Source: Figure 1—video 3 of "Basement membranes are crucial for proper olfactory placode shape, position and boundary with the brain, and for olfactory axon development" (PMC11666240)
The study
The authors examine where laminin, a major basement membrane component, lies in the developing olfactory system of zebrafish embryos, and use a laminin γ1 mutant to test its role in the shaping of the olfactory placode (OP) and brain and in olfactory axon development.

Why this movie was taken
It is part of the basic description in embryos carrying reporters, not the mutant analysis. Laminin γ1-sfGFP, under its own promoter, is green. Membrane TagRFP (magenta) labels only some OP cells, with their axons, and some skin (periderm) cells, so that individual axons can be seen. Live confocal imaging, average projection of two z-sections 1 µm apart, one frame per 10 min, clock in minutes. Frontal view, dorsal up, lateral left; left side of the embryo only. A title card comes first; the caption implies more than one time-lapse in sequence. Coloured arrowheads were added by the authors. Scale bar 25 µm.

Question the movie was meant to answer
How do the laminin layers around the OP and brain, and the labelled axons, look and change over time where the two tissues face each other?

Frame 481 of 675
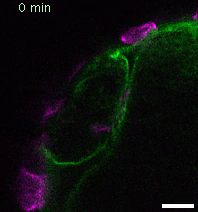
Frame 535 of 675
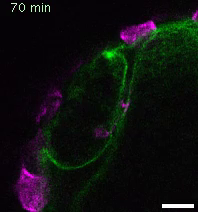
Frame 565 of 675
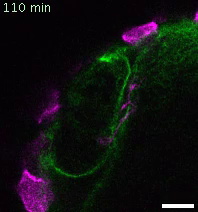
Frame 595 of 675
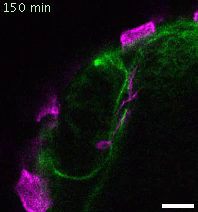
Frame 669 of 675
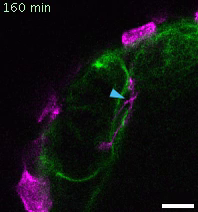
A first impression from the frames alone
Brain laminin fades beside waiting axons, and a labelled branch then crosses there. Frames: label lies against a nearly continuous brain-side line for about 70 min. The line there drops by about half between 70 and 100 min, and from 120 min an oblique process crosses its former position, just dorsal to a remaining strand with a sharp end. The OP sheet opposite stays bright. Inference: the brain entry may open late and next to axons, unlike the exit. This suggests different mechanisms for the two sheets, perhaps local degradation or displacement at entry. Whether axons cause the loss or wait for it is unknown.

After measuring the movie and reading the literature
Brain laminin gap opens beside arriving nose axons
In zebrafish embryos the laminin sheet around the brain is present when nose axons first reach it and is later lost beside them where an axon crosses; the authors already report this, and an apparent one-hour wait before it opens is seen clearly in only one embryo and is not secure in 3D.

What limits this result comes first. Nothing was perturbed, so whether axons cause the opening, and how, is untested. The main embryo has no z-stack. The one stack taken before the gap appears in the filmed plane, from the other embryo at 27 hpf, shows axons along the brain sheet and a faint, diffuse sheet over them in several planes. It does not show a cleanly intact barrier.

The observation itself holds in the main embryo. The brain-side laminin line is nearly continuous early in the second sequence, with label on it. Where the gap forms, net laminin is 39-52 units to 80 min, 24 at 100 min and 10-15 at 140-160 min. Signal integrated across the line falls too, from 216-258 to 74-88. Ventral sheets do not fade, and the neighbouring strand ends near its starting value even under magenta, so bleaching, scaling and red masking are poor explanations. An oblique process appears from about 100 min and crosses just dorsal to the strand.

The loss is wider than one entry hole. By 160 min almost the whole dorsal brain line is dim, and part of that is probably movement out of the thin slab.

A late opening beside axons appears in 2 of 2 embryos examined. A sharp local gap with sheet on both sides appears in 1 of 2, video 2, where it is marked over seven consecutive planes at the end. Waiting is weaker: label stays put for about 80 min in 1 of 2 embryos. In video 2 label grows dorsally past the later gap between the sheets before it opens, which is growth rather than waiting.

The source paper already says that the exit forms by incomplete assembly, while the entry opens in an assembled brain sheet with axon arrival, suggesting degradation or displacement. It cites this movie and proposes proteases and protrusive force as tests. Figure 1F-H and K show axons growing between the sheets before entry.

At most, a contact-to-opening delay of 60-80 min is left. It is unmeasured in the passages read, a true stall in only one embryo, and not secure in 3D. It also has a precedent: zebrafish DRG pioneers stall up to 100 min before spinal entry (PMC6362287). The opening is real in my judgement (80%); axons as its cause is an inference (60%); the delay as a new stall step is unlikely to stand on this evidence (15%).

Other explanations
1. Tilt or drift explains all the main-movie fading. For: loss reaches the dorsal corner, corner changes shape, brain haze rises 22 to 33, slab is only about 2 µm. Against: sharp-ended strand in the same plane stays bright; crossing process beside it; video 2 has a local gap confirmed over several planes. 20%.
2. Opening begins earlier, out of plane, so the 'wait' is only apparent. For: in the video 2 embryo's 27 hpf stack (540 min of its exit clock, about 60 min on the entry clock) magenta already lies along the brain sheet, and over it in z10-z16 the sheet is faint and diffuse, with magenta reaching its medial side in some planes (by eye). The plane shown in the entry sequence then looks intact and shows its gap only at about 190-200 min. Medial red is clear only from 160-190 min in the plane (z-score 3.8-4.8; marginal 2.3-2.4 at 130-140). Against: faint sheet in those planes may be oblique; no main-embryo stack. 45%, about timing only, compatible with a real opening.
3. Axon-independent brain remodelling or reduced laminin supply. Coincidence in 2 of 2 embryos is against it; no axon-free control. 15%.
4. Codec or red masking of green. Rejected as main cause: strand under magenta stays bright, and the line also fades where magenta is weak. Under 5%.
Rivals overlap and do not sum to 100%.

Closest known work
PMC11666240 (opened): same movie, same opening, same exit/entry contrast, same degrade-or-displace idea. Left over: intensity time course and a possible delay.
PMC6362287 (passages opened): zebrafish DRG pioneer axons stall at the spinal entry zone for up to 100 min, build actin-rich invasive structures and then cross; Src and pan-MMP inhibitors disrupt entry. Same kind of stall-then-cross on a similar time scale; differs in axon type and in the barrier imaged (radial glia, not laminin).
PMC6517278 (abstract only): olfactory ensheathing cells express Frzb, with roles in basement membrane breakdown, in mouse.
PMC9498339 (abstract only): cancer spheroids make expanding basement-membrane holes.
What is left as new: at most a 60-80 min delay, clear as a stall in 1 of 2 embryos.

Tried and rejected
Bleaching or rescaling: rejected. Codec masking as main cause: rejected. Line spreading within the measured width: rejected. A dorsal-travelling wave from bin midpoints: not usable, fits scatter. A stall in video 2: came out against; lateral label rises at rows 150-175 by 100-120 min, dorsal to the later gap near row 205, so axons kept growing between the sheets. Intact sheet in 3D before opening: the 27 hpf stack of video 2's embryo did not support it clearly. Video 2 intensities after 200 min are corrupted by the arrowhead and ignored; before that the line declines gradually and noisily, with no sharp onset. My earlier statement that no early stack was published was wrong. Searches found no other live record of olfactory entry opening.

